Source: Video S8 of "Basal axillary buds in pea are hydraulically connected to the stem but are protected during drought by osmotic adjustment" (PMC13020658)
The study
The authors use optical dendrometers (fixed time-lapse cameras) to follow the dimensions of the node-2 axillary bud and adjacent stem in garden pea (Pisum sativum cv. Torsdag), comparing well-watered and droughted plants. Water potential and osmotic potential were measured on separate plants.

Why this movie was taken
It is one droughted replicate, D5. Water was withheld from day 20 after sowing until rehydration on day 50; the replicate label (top right) turns blue upon rehydration. Stipules at node 2 were cut off on day 14 to expose the bud. The view shows bud and stem in profile, without fluorescent markers; the fixed black paper strip is a reference to correct for thermal expansion of the camera. The number at top left (17 to 53) appears to be plant age in days. Photoperiod 12 h. Images were recorded every 5 min; the movie's frame sampling is not stated. No scale bar.

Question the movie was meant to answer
How do the sizes of the bud and the adjacent stem change over day-night cycles, during drought and after rewatering?

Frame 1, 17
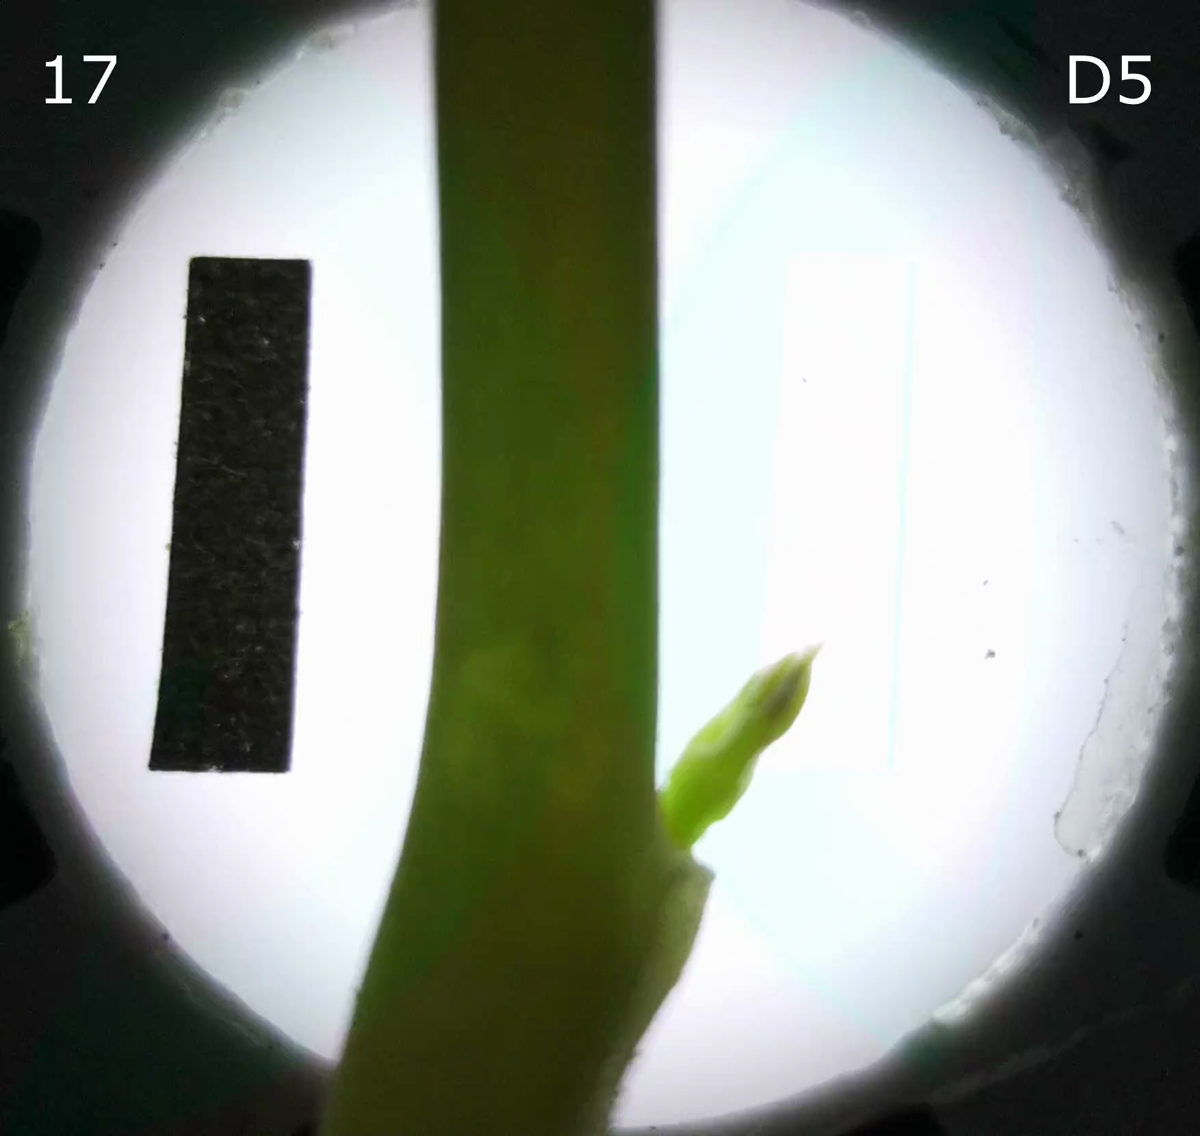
The pea shoot at node 2 joins two tissues that share a water supply but need not behave alike: the main stem, whose xylem carries water from the roots to the transpiring leaves, and a small axillary bud, a dormant-capable shoot with its own meristem wrapped in young leaves. In pea generally, basal buds are held back by apical dominance, through auxin from the shoot tip, strigolactones and competition for sugars. By day, transpiration lowers xylem water potential and draws water from living stem cells, so stems tend to shrink; at night they refill. Bud size depends on how well it is connected to that xylem, on its osmotic potential and wall properties, and on any irreversible growth. Drought and rewatering will test whether the bud follows the stem or holds its water independently.

At day 17, three days before water is withheld, both tissues look hydrated: the stem is broad with smooth, straight flanks, and the bud is plump at its base and stands away from the stem, its young leaves still closed into a pointed tip. The stump beneath it is probably what remains of the excised stipule. One frame cannot show whether the bud is growing or arrested, so this is the pre-drought reference.

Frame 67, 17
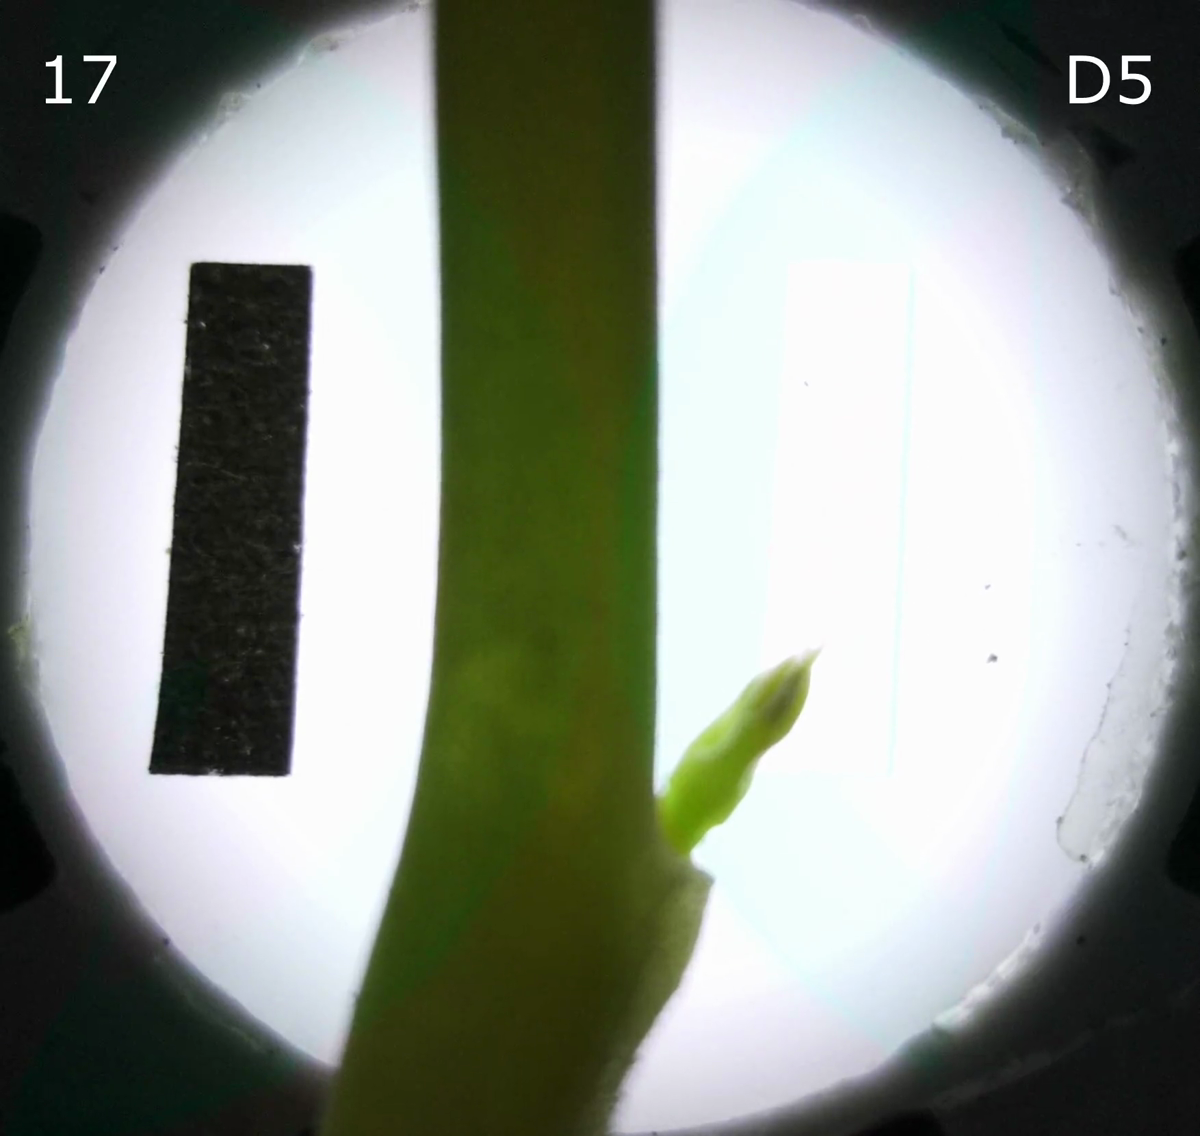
Within day 17 the well-watered node holds steady: neither the stem nor the bud changes size by an amount that can be read by eye. The stem flanks keep their spacing, and the bud keeps its length, angle and closed tip. Bud and stem move slightly together with the fixed paper strip, so that shift comes from the camera rather than from growth or water loss.

With soil water available, root uptake probably keeps close pace with transpiration, so the stem's living cells lose little water and any daily shrinkage is too small to see here. The bud shows no elongation or leaf opening, which fits a bud held back by the shoot apex, although part of one day is too short to tell arrest from slow growth. This steadiness gives a baseline: later shrinkage must exceed the shared shift with the strip before it can be read as a change in tissue water.

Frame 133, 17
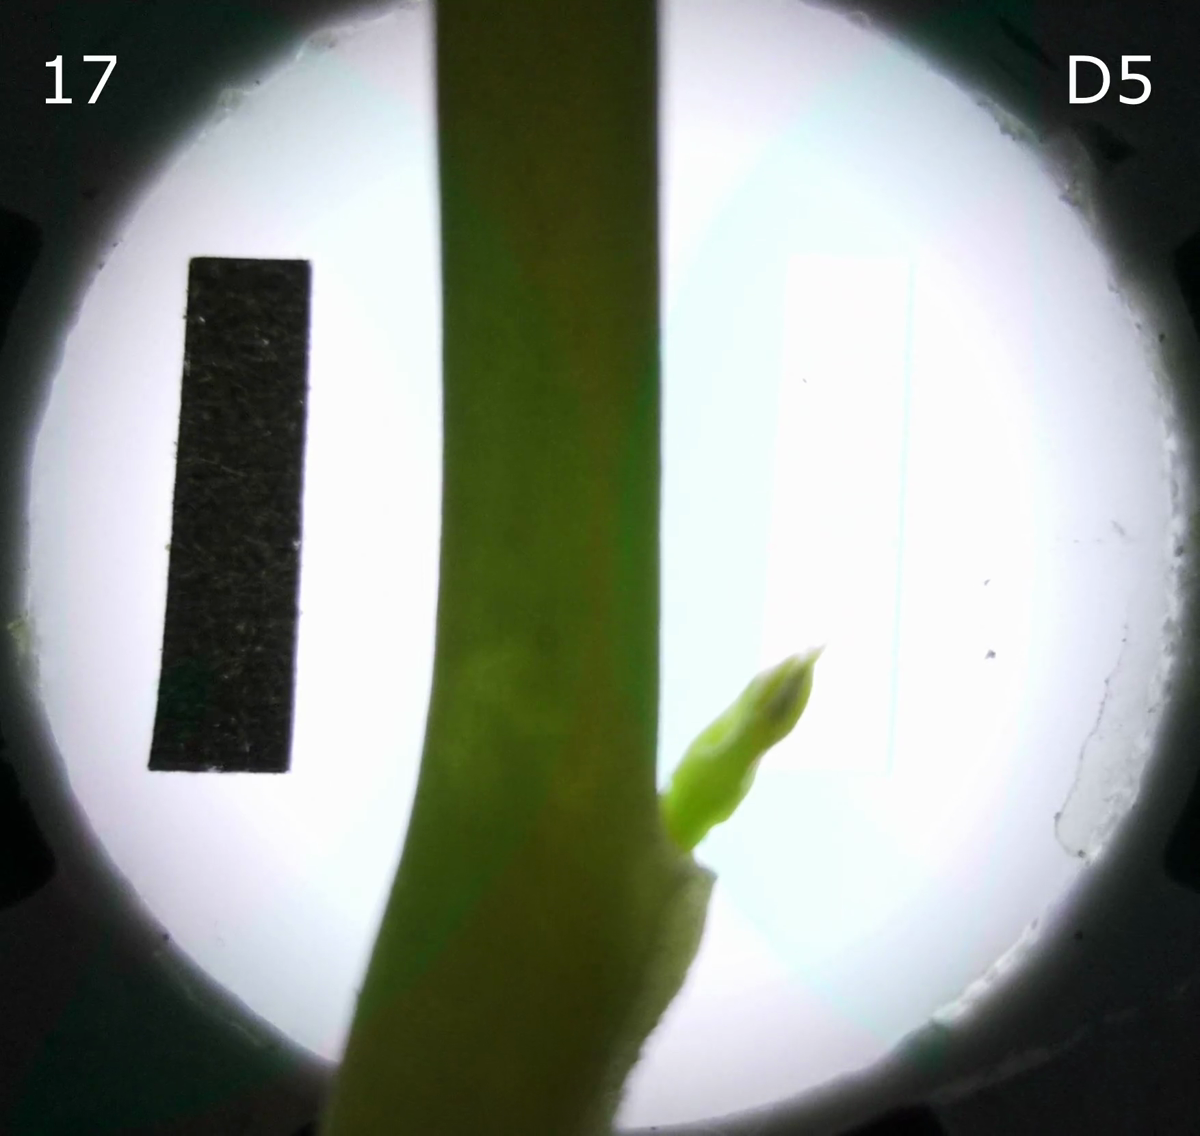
The well-watered node keeps its water balance through this further part of day 17, and the bud keeps its closed tip and slender form. The stem is at most a trace wider at the end, by about half a per cent, well below what the eye can read, and the bud shows no growth. Stem and bud move sideways away from the fixed strip in one small, abrupt step, so this part of the movement is not the camera's. A step is less like steady growth than like a quick change in posture or slipping in the mount, and neither alters the reading of water status.

The strip itself shifts once a day with the temperature of the camera, and that rhythm suggests this stretch runs from the warm, probably lit, half of the cycle into the cool, probably dark, half. The trace of widening comes after that change, as expected if living stem cells take back a little water when transpiration falls, but a single trace this small cannot show it.

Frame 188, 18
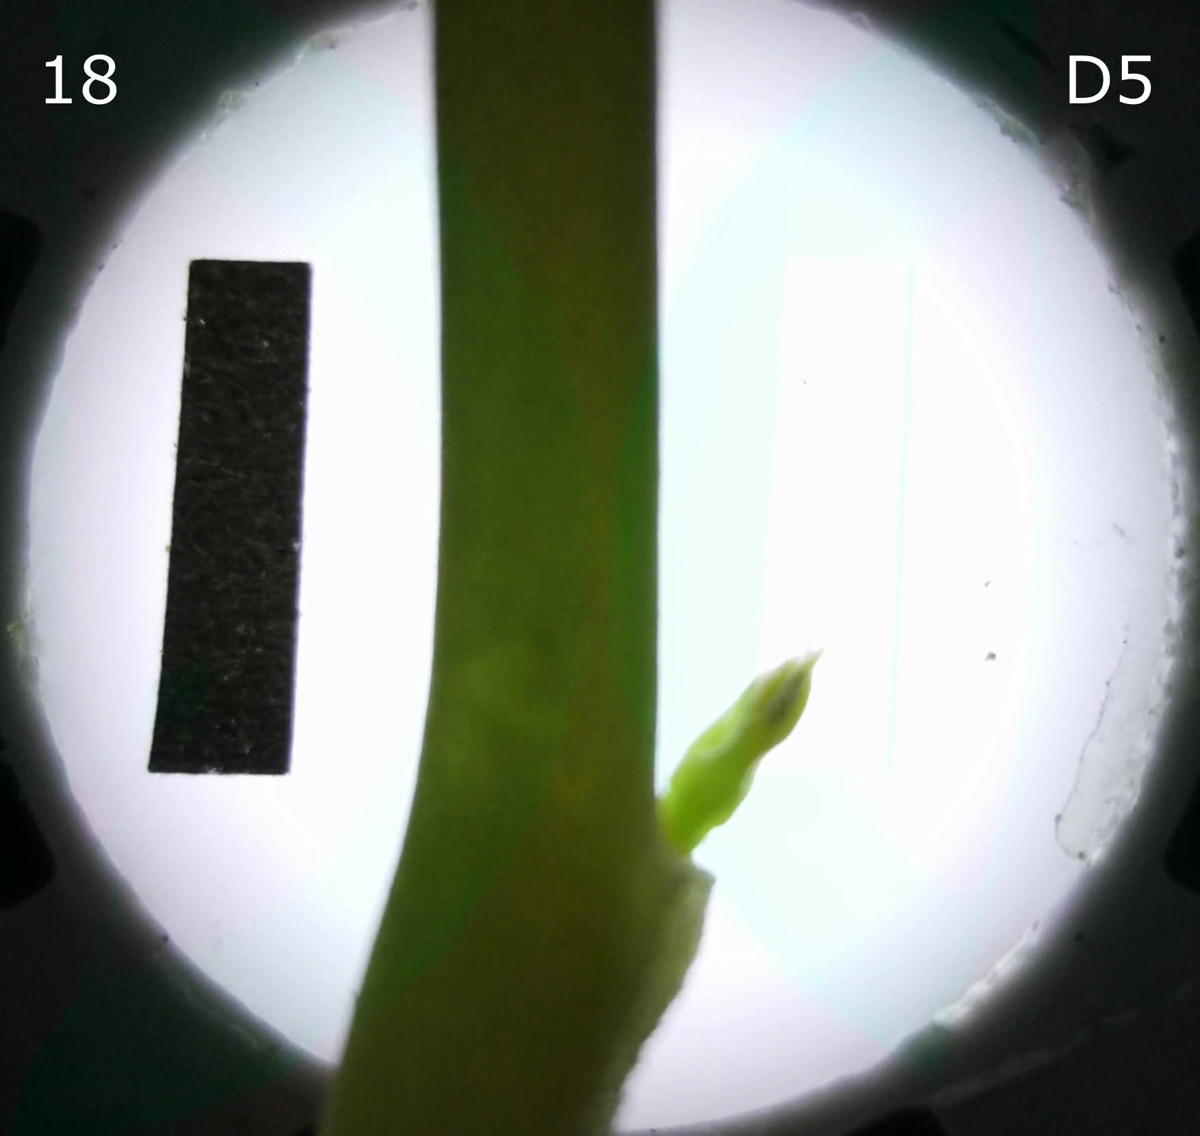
The well-watered node enters day 18 with its water balance intact and its bud still not visibly growing. The stem's flanks keep their spacing, so its living cells show no net loss or gain of water large enough to read by eye. The bud keeps its length, girth and closed tip, and its small downward movement is shared with the fixed strip, so it is not drooping or shortening.

The stem now sits very slightly closer to the strip, opposite to the earlier sideways drift. That weakens the idea of a progressive lean and fits a small reversible change in posture or mounting.

The lack of elongation as the record passes from day 17 into day 18 adds modest support for a bud held in arrest or growing very slowly. Because water is still being supplied, that restraint cannot be due to the drought treatment; apical dominance is the likelier cause, though nothing here tests it.

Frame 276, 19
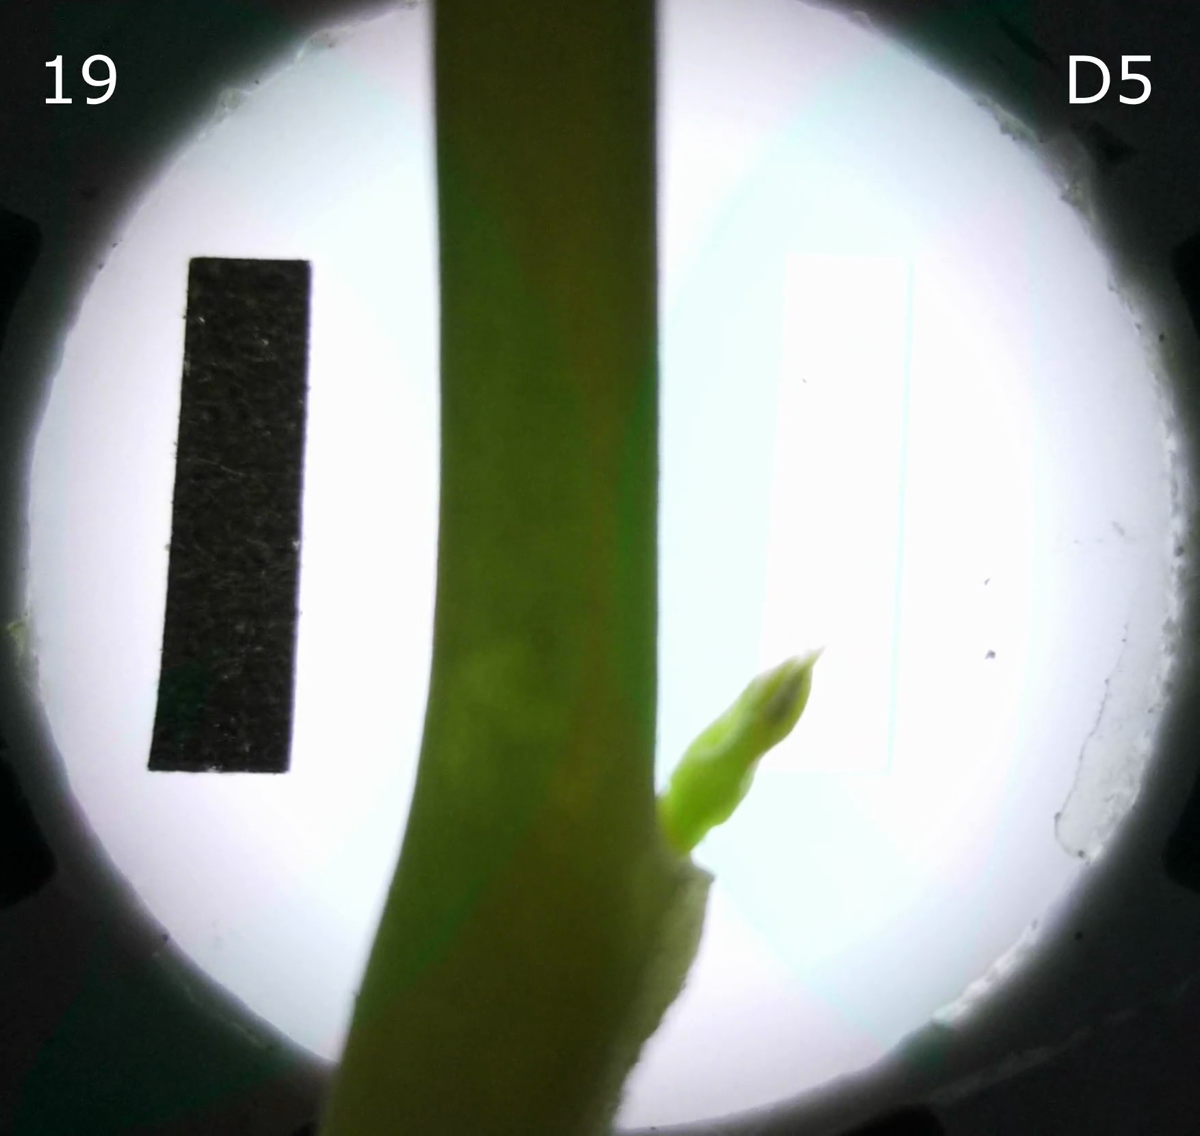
The well-watered node still keeps its water balance as the record passes into day 19, the last full day before water is withheld. The stem's flanks stay equally spaced throughout, and the bud keeps its length, girth and closed tip, so neither tissue gains or loses a readable amount of water. The stem also holds its distance from the strip, so the slight sideways movements seen earlier have not built into a lean.

The stem's living cells probably stay close to full turgor because the roots replace transpired water almost as fast as it is lost. Daily swings too fine to judge by eye remain possible. The bud has now shown no visible elongation or leaf opening since the record began on day 17, while its supply was good. This strengthens the case that something other than water shortage restrains it, though very slow growth is not excluded.

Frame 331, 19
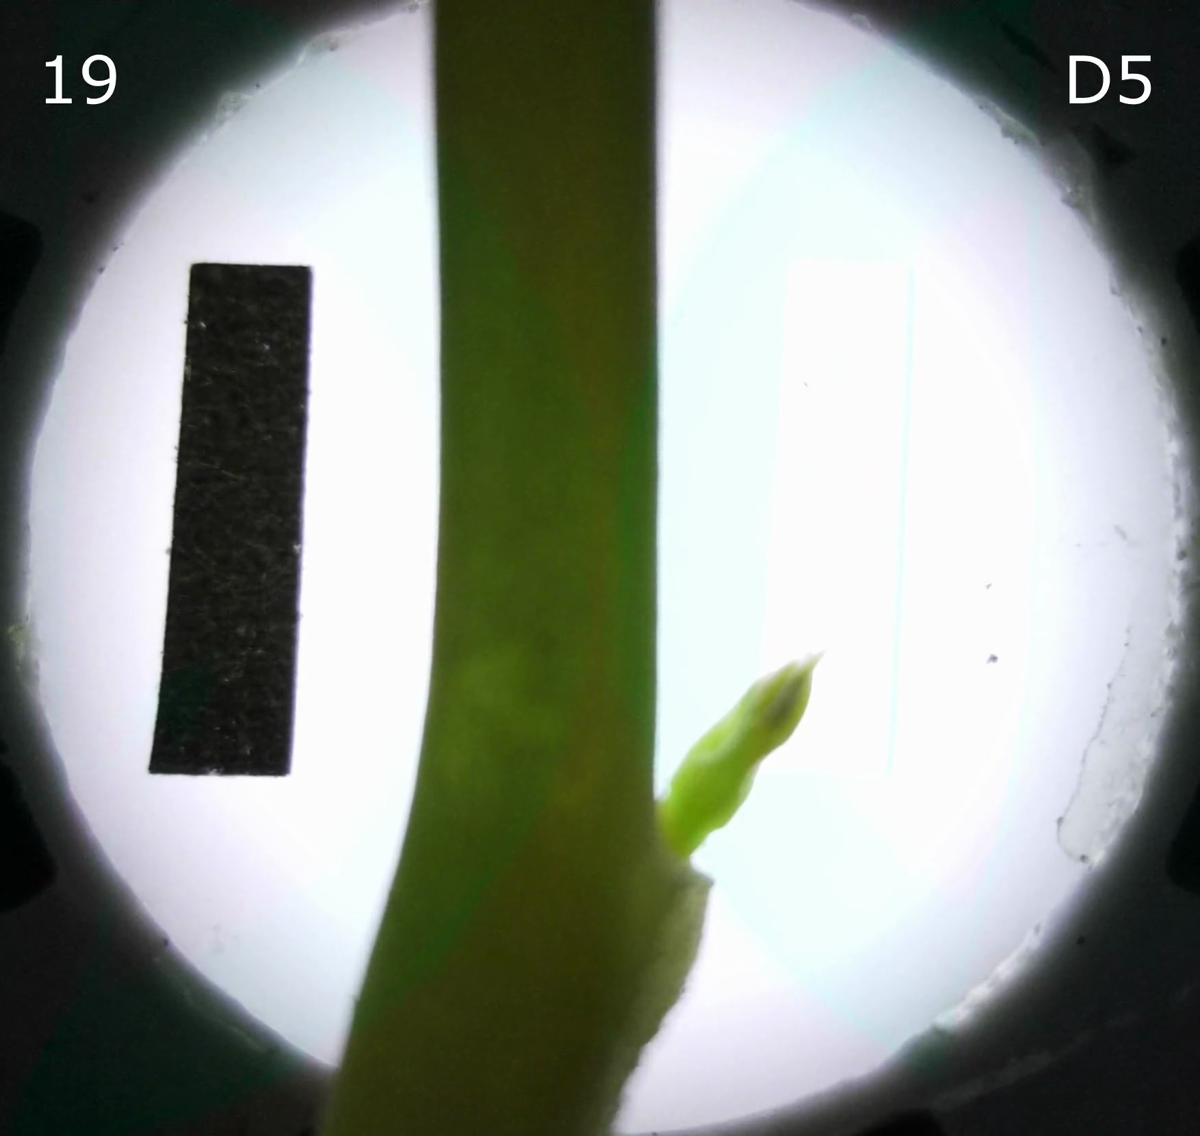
The well-watered node keeps its water balance through this further part of day 19, and neither tissue visibly changes size. The stem's flanks hold their spacing along its length, and the bud keeps its length, girth, angle and closed tip. The bud's slight downward displacement is matched by the fixed strip, so it reflects the camera rather than drooping or loss of turgor.

The stem's living cells are therefore probably still exchanging too little water with the xylem to alter its width by an amount the eye can read. The bud is as compact as before while its supply is still good, which adds a little more support for arrest or very slow growth, without identifying the signal that restrains it.

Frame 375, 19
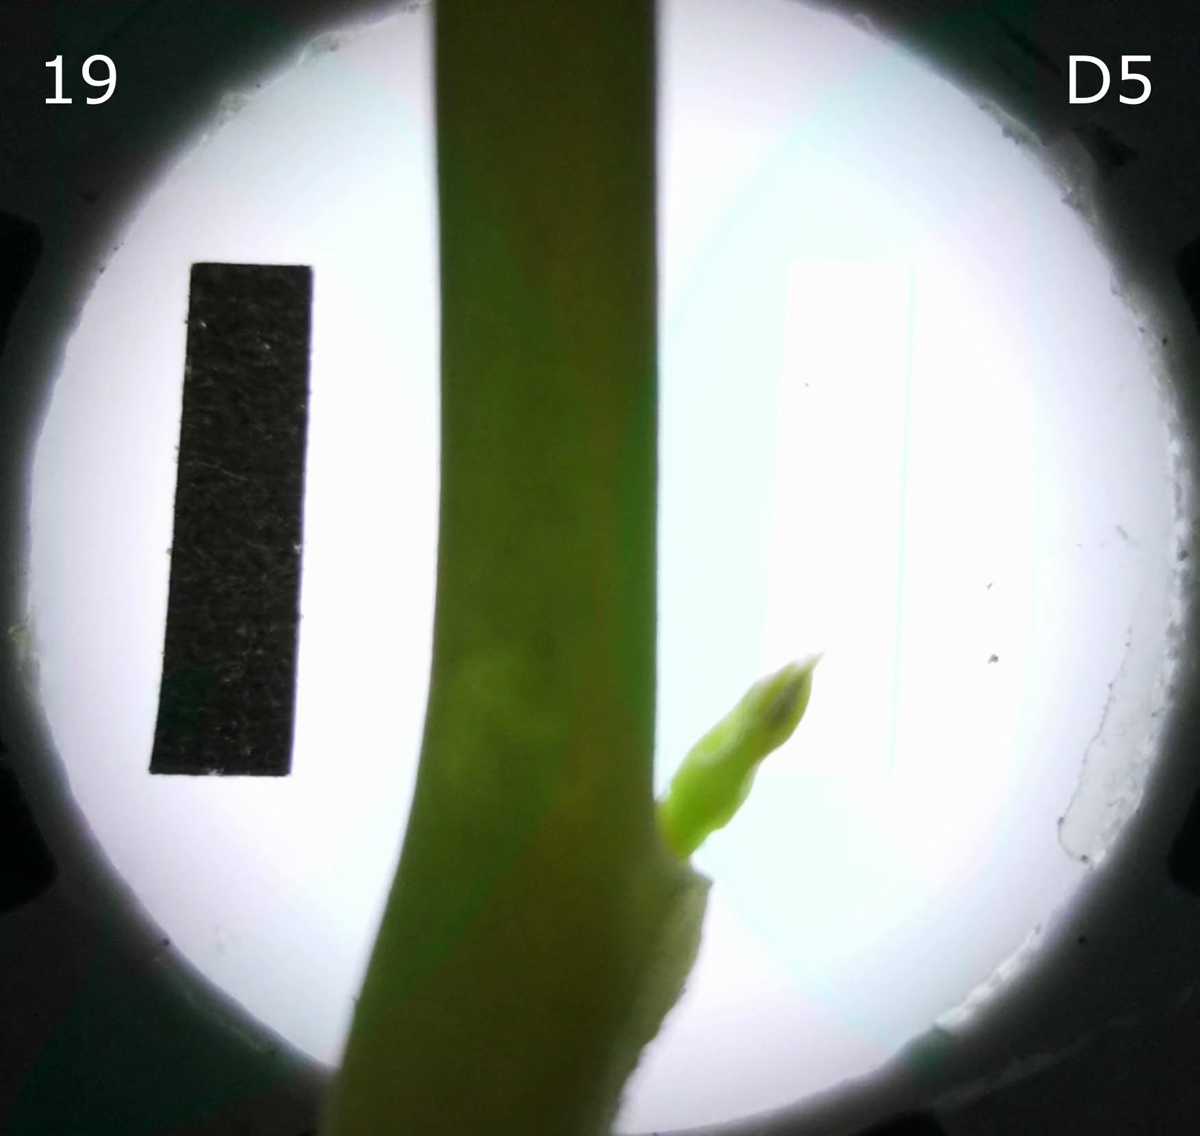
The well-watered node shows no readable change over this last stretch of day 19: the stem's flanks keep their spacing, and the bud keeps its length, girth, angle and closed tip. Stem and bud also hold their positions relative to the fixed strip, so the shoot is neither leaning nor drooping. The stem's living cells therefore probably remain near full turgor, with any exchange of water with the xylem too small to see by eye, and the bud still gives no sign of leaving its arrested or very slow-growing state.

Water is withheld from day 20, so this is close to the final hydrated reference. The soil will probably buffer the plant at first, because the roots can draw on stored water before xylem water potential falls far. An immediate loss of stem width is therefore not expected.

